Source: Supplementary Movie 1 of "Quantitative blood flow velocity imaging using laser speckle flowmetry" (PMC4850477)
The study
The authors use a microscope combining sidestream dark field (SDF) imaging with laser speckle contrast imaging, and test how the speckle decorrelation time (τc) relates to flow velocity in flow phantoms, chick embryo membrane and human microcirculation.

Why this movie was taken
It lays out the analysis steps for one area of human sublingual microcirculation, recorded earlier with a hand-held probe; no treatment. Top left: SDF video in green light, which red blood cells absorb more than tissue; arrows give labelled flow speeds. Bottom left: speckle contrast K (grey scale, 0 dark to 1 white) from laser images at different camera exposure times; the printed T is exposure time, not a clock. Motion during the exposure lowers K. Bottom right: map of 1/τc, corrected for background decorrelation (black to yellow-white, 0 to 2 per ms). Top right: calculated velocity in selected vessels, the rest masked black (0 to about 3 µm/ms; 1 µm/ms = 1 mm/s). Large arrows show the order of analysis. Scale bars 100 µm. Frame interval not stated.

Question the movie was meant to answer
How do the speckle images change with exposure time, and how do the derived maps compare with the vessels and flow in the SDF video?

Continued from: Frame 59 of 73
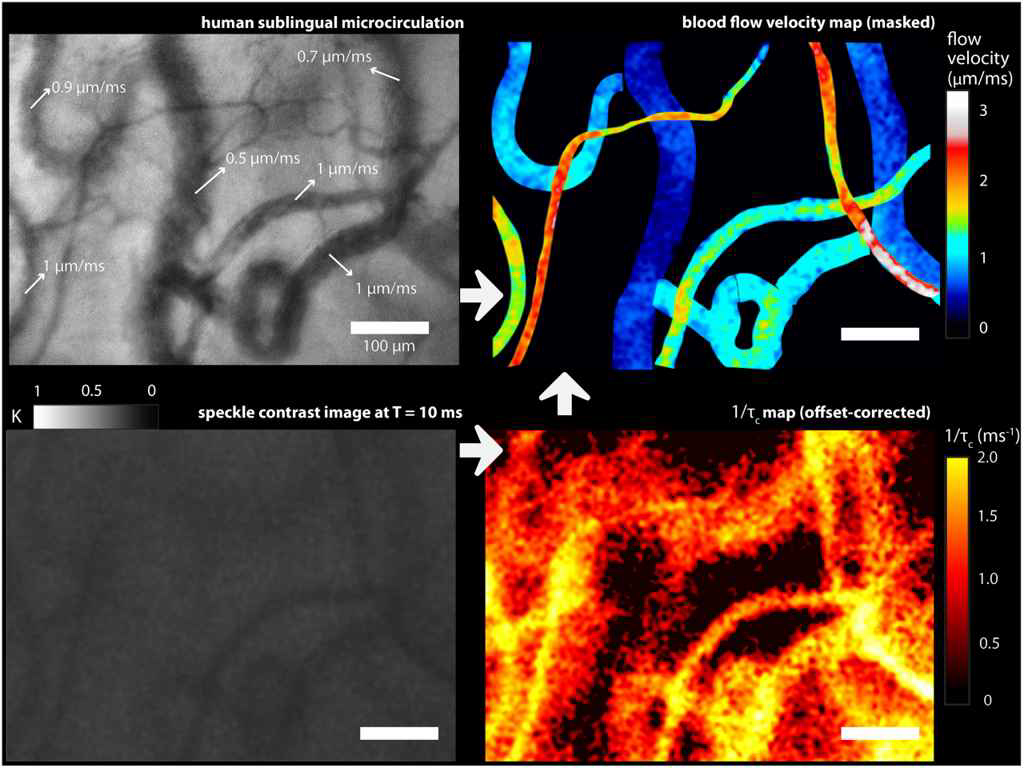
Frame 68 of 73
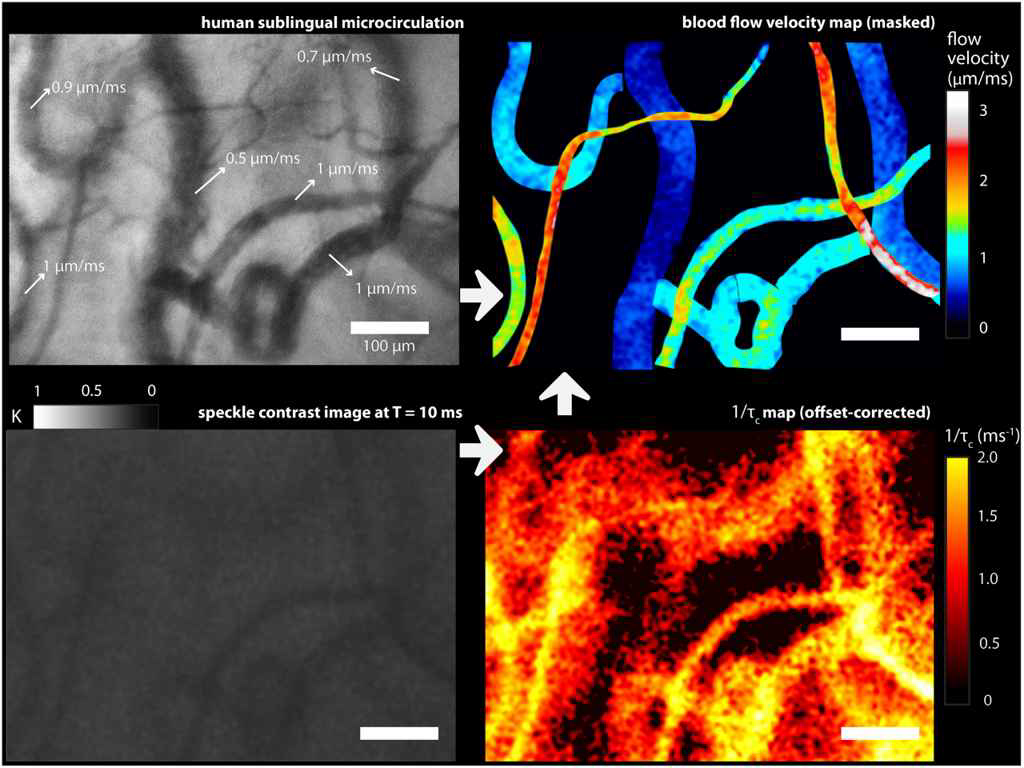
Red cells keep passing through the arch in uneven batches, still moving toward its far junction. Its lower limb fills into an even column midway through this interval, then turns patchy again, with no lasting change in course or calibre. The feeder's upper branch, pale at the start, fills with cells again by about frame 63, so it was under-supplied rather than closed. The hair-thin thread between arch and wider vessel weakens slightly around frame 65 and is then as dark as usual.

The feeder passes further cell-poor stretches. One is at the fork and lower branch in frames 62 and 63; another lies in the lower limb at frame 65, higher up at 66, near the bend at 67, and just short of the broad vessel at 68. The repeated order again shows flow from the lower limb to the fork. Patterns in the upper branch advance only about 25 µm per frame, against 70 or more in the feeder, which supports the slower flow mapped there.

The fastest mapped vessel, reaching about 3 µm/ms beyond the arch, has no equally distinct red-cell column in the SDF view, only diffuse shadow. It may lie deeper: speckle reports moving scatterers, whereas SDF needs a sharp haemoglobin shadow. That makes its velocity hard to check here.

Exposure stays at 10 ms, with the speckle image held.

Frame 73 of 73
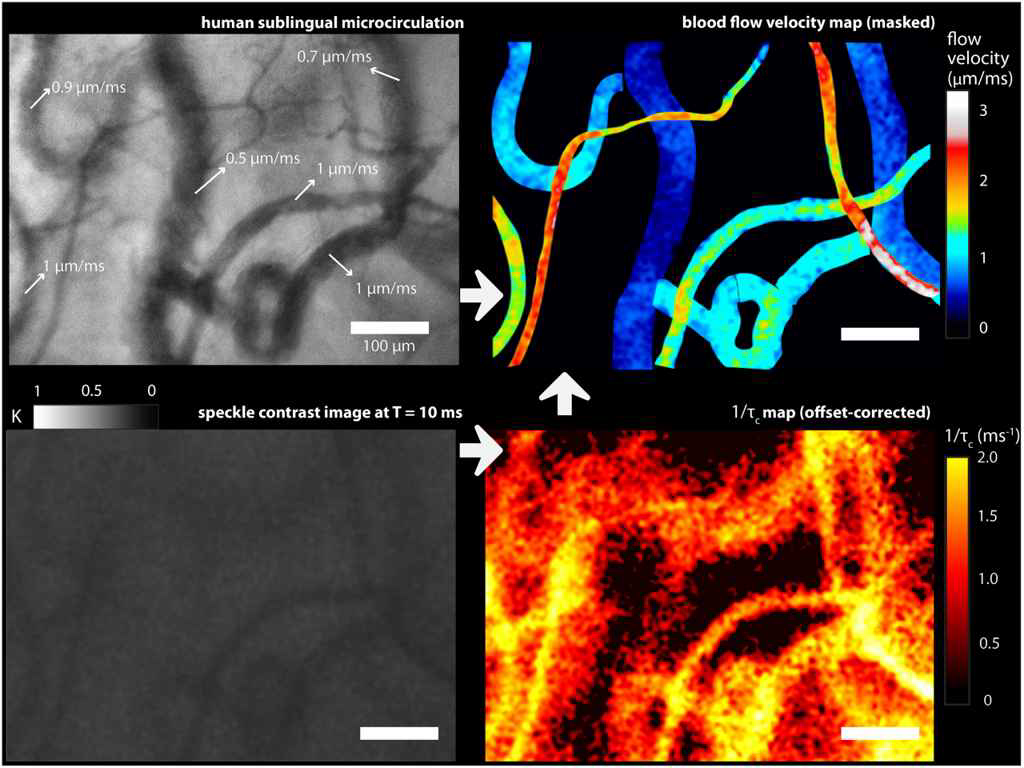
Blood still reaches the whole network at the end, including its finest channels, though never quite evenly. Another cell-poor stretch is at the feeder's fork in frame 70 and in the lower branch at 71, while a further one climbs the feeder to the edge of the broad vessel by frame 73. The hair-thin thread between the arch and the wider 1 µm/ms vessel remains traceable. The arch keeps its course and its width of about 24 µm, so changing cell packing, not constriction, alters its look. The broad vessel still flows toward the loop, more slowly than at the beginning.

The speckle panel stays at its 10 ms image. Across the three exposures contrast fell from about 0.48 to 0.28, then 0.22, as red-cell motion averaged out more of the pattern. The derived velocities broadly match the labelled flows, including about 0.5 µm/ms in the broad vessel and 1 in the wide vessel feeding the loop. The feeder carries no label, but its gaps move several times farther per frame than cells in the broad vessel, as the map predicts. The fastest channel beyond the arch remains unverified, and the masked map omits the capillary bed, where exchange probably occurs.

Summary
Blood flows through a shallow network under the tongue. Wide vessels, probably venules, carry densely packed red cells slowly. A slender feeder, probably an arteriole, crosses one of them and supplies finer channels. Haemoglobin makes the cells dark in green light, and their motion scrambles laser speckle.

Vessel courses and widths held from frame 1 to 73 (frame interval unstated), with no clear constriction, dilation or lasting closure. Direction can be read from moving patterns. The broad vessel runs toward the loop; the 0.7 µm/ms vessel and the arch run toward the arch's far junction; from there the wide 1 µm/ms vessel feeds the loop. Cell-poor gaps repeatedly ran up the feeder, across the broad vessel and into the fork (frames 3 to 5, 12 to 15, 20 to 25, 39 to 46, 47 to 53, 65 to 71). Cell steps in the broad vessel fell from about 17 µm per frame at the start to about 9 around frames 41 to 49, and stayed below the starting value.

Exposure time, not physiology, drove the speckle changes. Each exposure is one held image: contrast about 0.48 at 1 ms (frames 1 to 25), 0.28 at 5 ms (26 to 49) and 0.22 at 10 ms (50 to 73).

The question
The movie answers the question partly. Longer exposure lets moving cells average out more of the pattern, so contrast falls everywhere. Vessels are nearly hidden at 1 ms, faint at 5 ms, and the arch is clearest at 10 ms. The fastest slender vessels stand out from tissue best at 5 ms. In other work, sensitivity peaks when exposure is about 2 to 10 decorrelation times (PMC10589309), so no single exposure suits every vessel.

The 1/τc map follows many visible vessels but also spreads through tissue and only weakly marks the slow broad vessel. Masked velocities broadly match the labels: about 0.5 µm/ms in the broad vessel and 1 in the loop, but nearer 1.5 than the labelled 1 beside the feeder's lower limb. There, cell steps of about 33 µm per frame, like those in the other wide 1 µm/ms vessel, favour the label. The feeder, mapped near 2 µm/ms, is unlabelled, but its gaps move about 70 µm or more per frame, which supports its rank. The fixed maps and held speckle images cannot test changes over time.

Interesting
The feeder's mapped velocity falls from about 2 µm/ms to 1 or less along the upper branch. Flow runs toward the fork, and upper-branch patterns move only about 25 to 40 µm per frame, so blood probably divides and slows there. High-speed SDF, with diameters measured in each branch, could test whether volume flow is conserved.

Fine channels pale and refill one after another while neighbours stay dark and sharpness is steady. I am fairly confident that these are moving cell-poor stretches, less sure whether they are plasma pockets or follow white cells, which make such gaps in nailfold capillaries (PMC5871877). Oxygen supply may flicker without vessel closure. Labelled white cells and plasma in an animal model could separate the two.

The broad vessel slowed to about half while its width and most neighbours hardly changed. Breathing, outflow pressure or probe contact could do this. Recording probe pressure and pulse would tell.

The fastest mapped vessel, beyond the arch, reaches about 3 µm/ms but casts only a diffuse SDF shadow, and no motion could be followed there. It may be a deeper arteriole. Optical coherence tomography angiography could give depth, and Doppler coherence tomography its speed.

